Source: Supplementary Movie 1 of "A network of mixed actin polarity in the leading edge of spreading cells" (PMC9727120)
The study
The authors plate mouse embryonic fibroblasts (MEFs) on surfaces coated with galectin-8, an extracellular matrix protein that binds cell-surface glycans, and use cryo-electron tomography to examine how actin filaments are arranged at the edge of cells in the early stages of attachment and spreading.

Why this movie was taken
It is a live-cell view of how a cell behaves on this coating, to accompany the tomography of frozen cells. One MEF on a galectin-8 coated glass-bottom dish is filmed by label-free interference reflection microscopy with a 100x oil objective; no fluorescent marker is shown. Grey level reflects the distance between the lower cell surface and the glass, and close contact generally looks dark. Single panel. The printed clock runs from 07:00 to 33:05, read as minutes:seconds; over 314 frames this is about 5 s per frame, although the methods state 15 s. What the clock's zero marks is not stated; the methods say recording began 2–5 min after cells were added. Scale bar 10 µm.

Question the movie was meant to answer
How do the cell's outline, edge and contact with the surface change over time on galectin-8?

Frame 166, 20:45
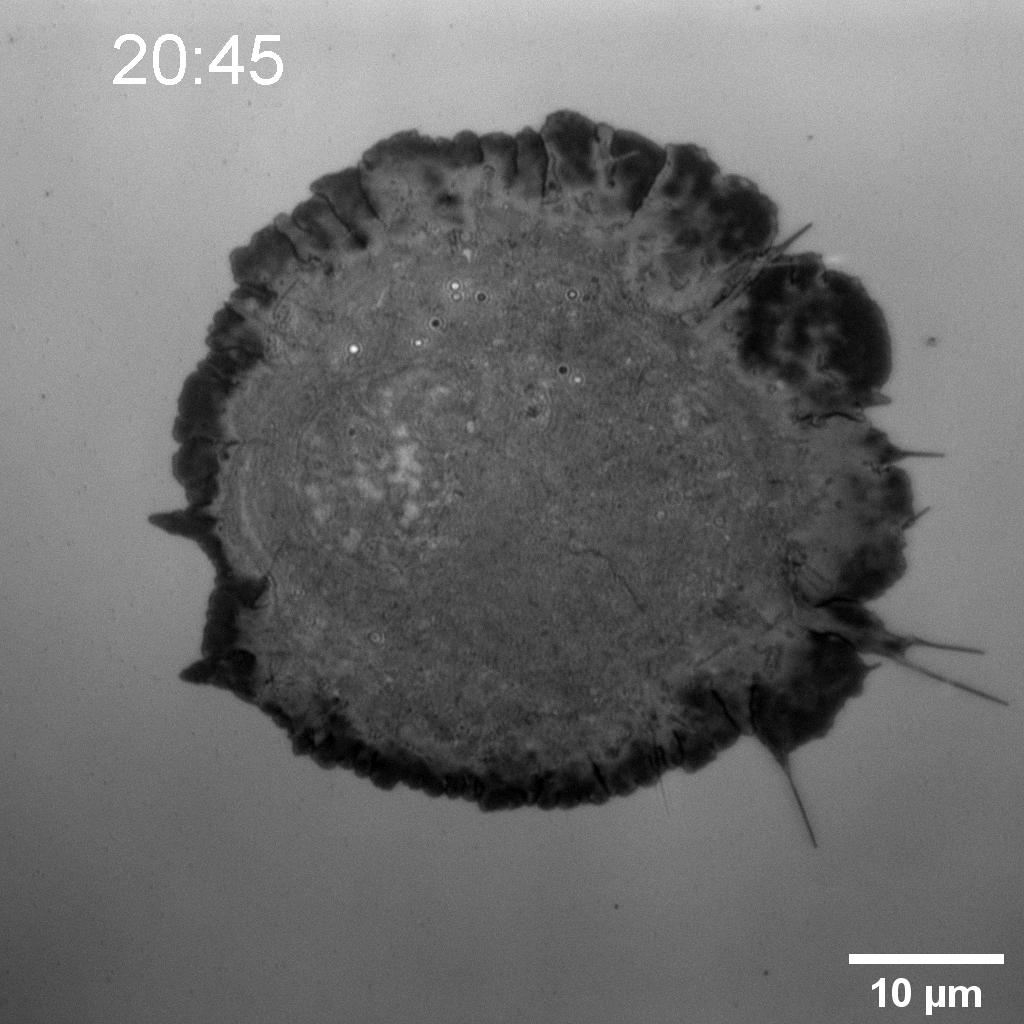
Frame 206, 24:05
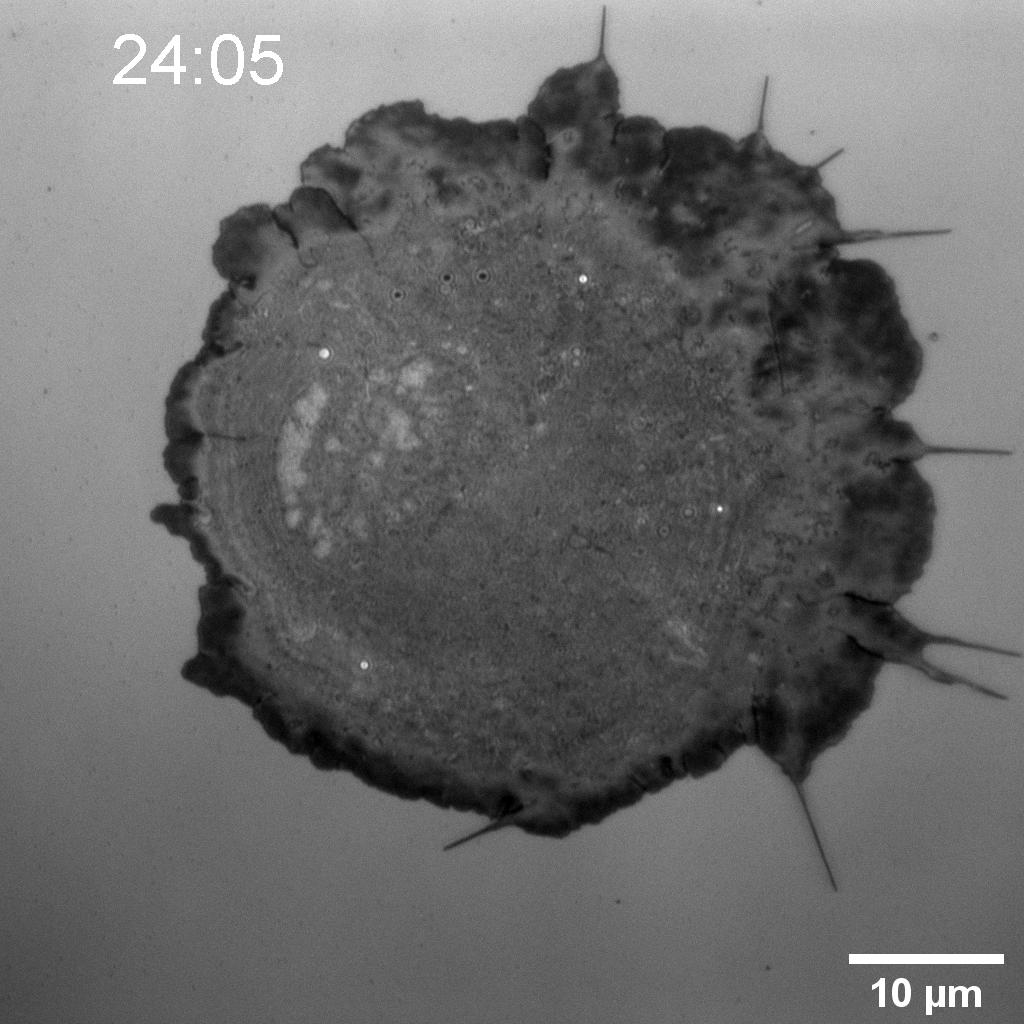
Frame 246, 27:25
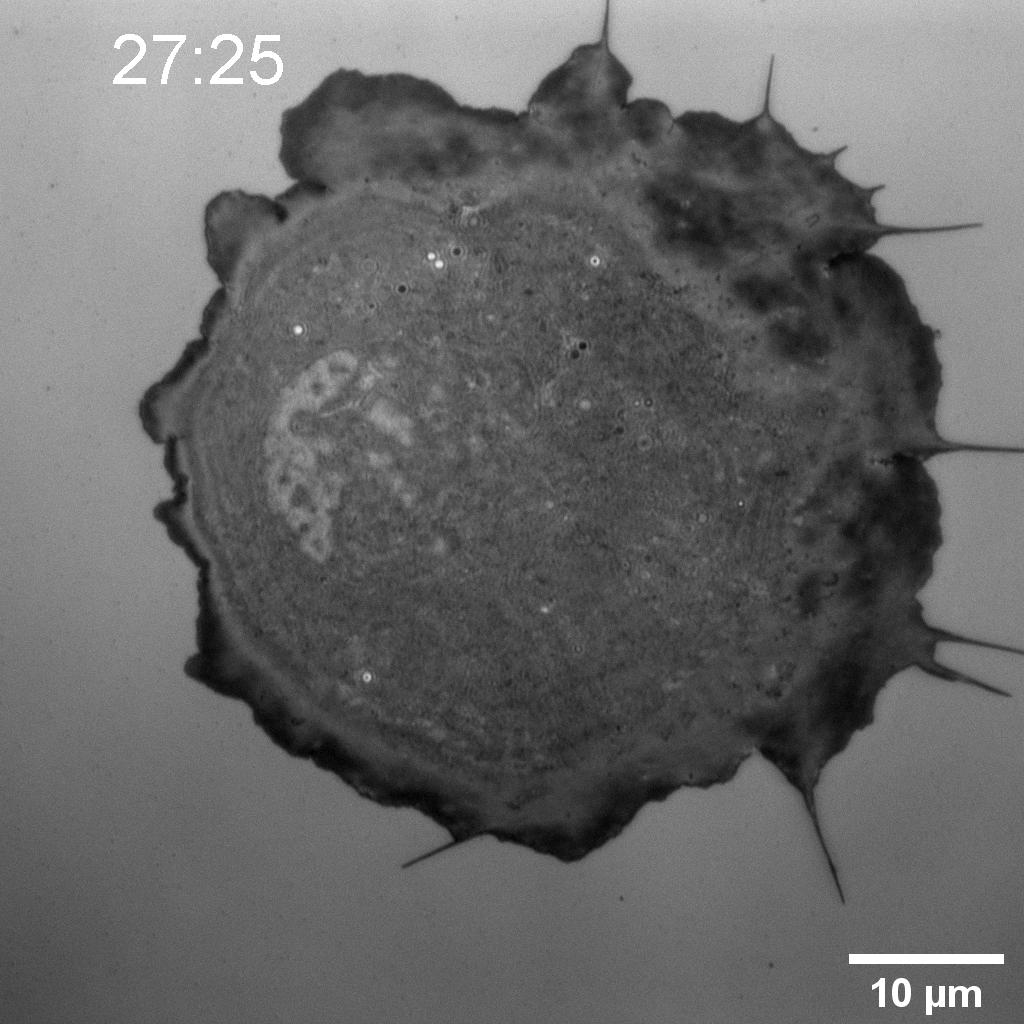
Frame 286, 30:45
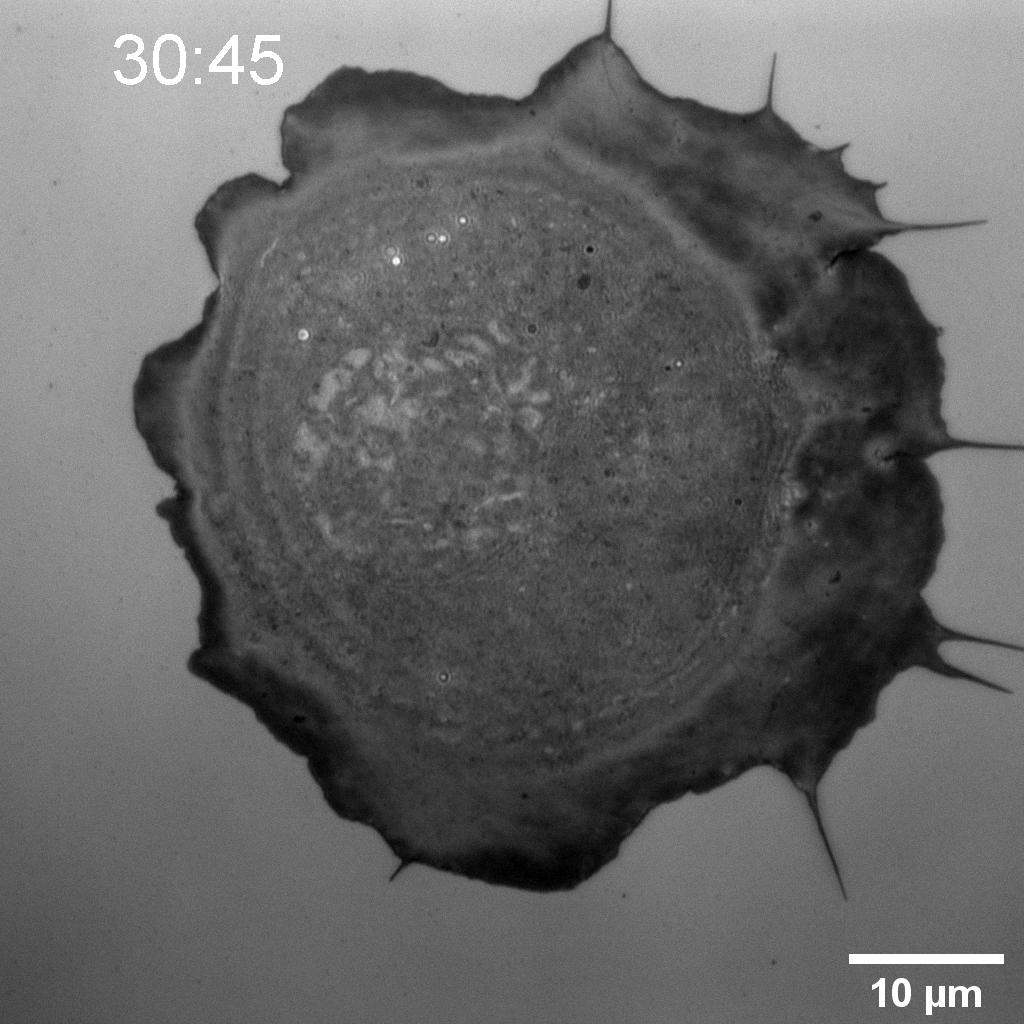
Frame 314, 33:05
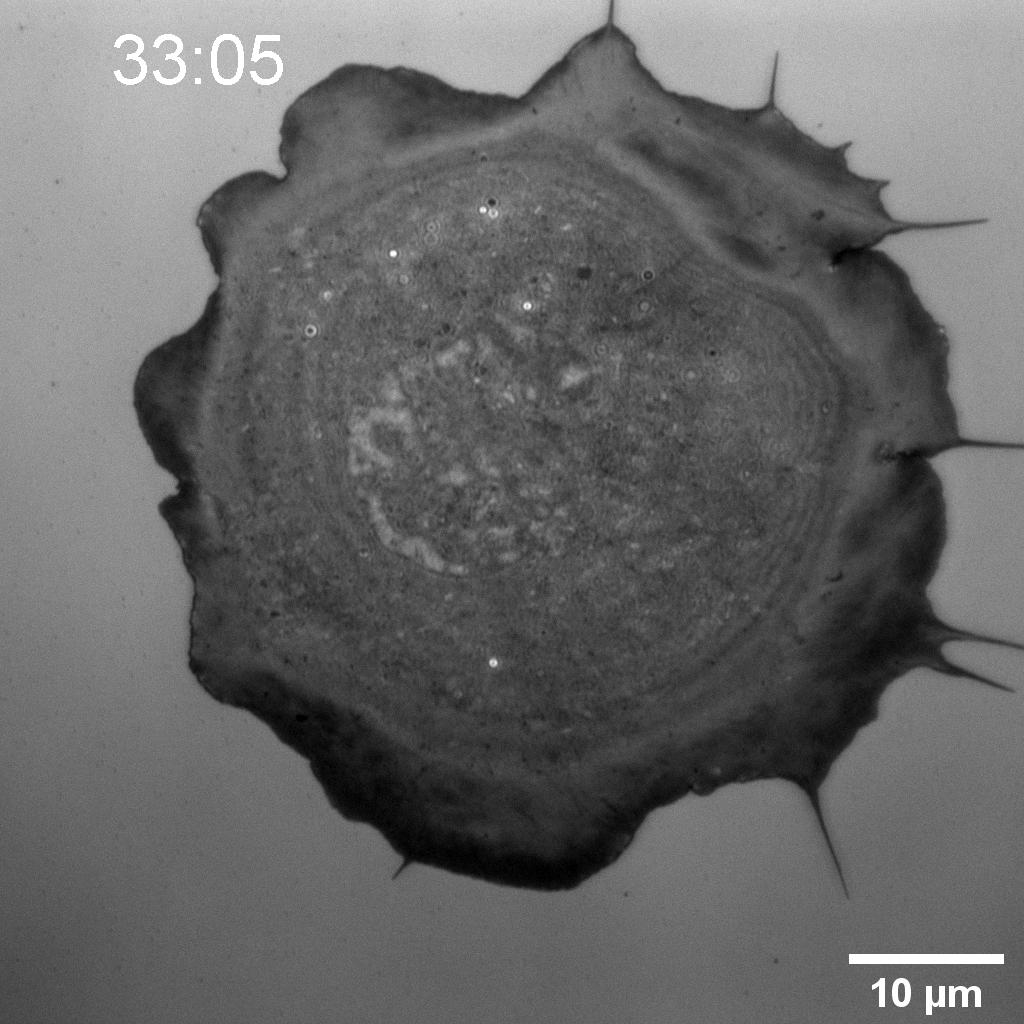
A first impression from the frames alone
The cell body slides several micrometres inside an almost stationary footprint. Seen: between 27:25 and 33:05 the outer edge of the pale-patch field moves away from the notch flank by several micrometres, fringes on that side move inward and spread, and by 33:05 the opposite body border bulges about 4 µm toward the fast flank while the outer edge gains at most about 1 µm. Inference: these may be one movement, with cytoplasm and perhaps the nucleus moving toward the side that spread fastest, making this a symmetry break of contents before outline. It could come from contraction on the notch side, pressure-driven flow or nuclear positioning. Separate local thickness changes could mimic it.

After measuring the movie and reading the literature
Cell contents shift toward centre inside still outline
Late in spreading, the thick middle of the one cell filmed, probably with its nucleus, shifts several micrometres sideways within an almost motionless outline, from off-centre back toward the middle.

What could not be tested comes first: this is one event in one cell, with no nuclear or myosin label, no drug, and a recording that stops while the movement continues. The only other live movie ends about ten minutes too early on its clock to show the event.

Within that limit the observation holds. After removal of 0.4 µm of stage drift, the round pale-patch field moves 4.6 µm to the right between about 27:50 and 33:00, measured by its left edge and by a circle fitted to the whole field. The interference fringes, which are contours of cell height, turn at about the same time from a weak pattern to a translation pattern: inward on the left, outward on the right, about 0.8 µm/min, with the predicted sign at 20 of 24 angles in each half of the final window. Four earlier windows show no such dipole in x. Meanwhile the footprint centroid moves 0.3 µm the other way and area grows 6%.

Several measurements narrow this. Granules outside the patch field are too few to confirm transport: 9 of 13 go right, against 7 of 10 beforehand, though their median speed rises. One granule went nearly 8 µm and another half a micrometre, so the contents do not move rigidly. The 4 µm bulge on the right is mostly recovery of an earlier retreat. A mild uniform contraction accompanies the shift, and the patch field had drifted 1.3 µm left beforehand.

A symmetry break of contents before outline is not supported. The footprint had become uneven first: its centroid moved 3.5 µm right by 22 min and then stopped. The field was 9.5 to 11 µm to the left of it, and closed to 6 µm only at the end. I read this as delayed recentring, about 60% likely. Calling the field the nucleus, and contraction the cause, is inference. Early polarization to the right and separate thickness changes remain possible.

The source paper uses the movie only to show fast radial spreading; Figs 1, 3, 4, 6 and Supplementary Fig. 1 do not show this cell or a body shift. The nearest paper I opened, on mass and nucleus redistribution in spreading fibroblasts, makes the class familiar. What is left is the lag of several minutes and the nearly fixed outline, in a single cell on galectin-8. Nuclear and myosin labels, blebbistatin and longer recordings of many cells would decide.

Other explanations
Early symmetry break toward a future front (about 20%): direction matches the flank that spread fastest; against, offset falls from 11 to 6 µm and no migration is recorded. Decided only by a longer movie.
Separate thickness or contact changes without body transport (about 15%): fringes are height contours, patches remodel constantly, the right border retreats then returns, and outside granules do not settle it (9 of 13 right versus 7 of 10 before). Against: the whole round field, fitted without using the fringes, moves 4.6 µm with the same direction and start.
Isotropic contraction: a minor part only (uniform -0.15 versus dipole ~0.8 µm/min at f281-297).
Shear or rotation of contents: likely contributes (7.9 versus 0.5 µm granules), but predicts no radial fringe dipole.
Stage drift: 0.4 µm, removed: rejected.

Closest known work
Nearest opened: PMC7463699 (passages), label-free phase imaging of spreading Rat2 fibroblasts: dry mass and nucleus redistribute, nucleus slightly rearward in polarized cells. Same: contents are repositioned as fibroblasts spread and polarize. Differs: here the field moves toward the middle, within minutes, inside a nearly fixed outline, on galectin-8.
PMC8730821 (opened, passages): moving cell boundaries transmit viscous stress to the nucleus in spreading fibroblasts. Differs: nuclear shape and nearby moving boundaries; here the outer edge is almost still.
PMC7295813 (opened, passages): actomyosin forces centre or off-centre nucleus-like clusters in extract droplets. Differs: cell-free.
Leads from memory, not readable: Wu et al. 2014, actomyosin pulling the nucleus toward a new protrusion without rear detachment, probably closer than any opened (a check failed, a check did not return it); Alam et al. 2015 (a check failed).
Left as new: the timing and the fixed outline in one cell on this coating.

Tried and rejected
Two-dimensional texture flow: near zero, but glass-fixed texture dominates, so it speaks neither way; a motionless ventral membrane is not claimed. Threshold centroid of all pale patches: contaminated by edge fringes early, replaced by circle fit. Circle fit before ~f170: jumps between structures, not used. Free-radius fit: unstable at f211 and f261, so fixed radius used. Granules as proof of coherent transport: withdrawn after splitting inside from outside the patch field. Uncorrected kymographs include stage drift and were replaced. The search on galectin-8 spreading with nucleus movement found nothing closer.

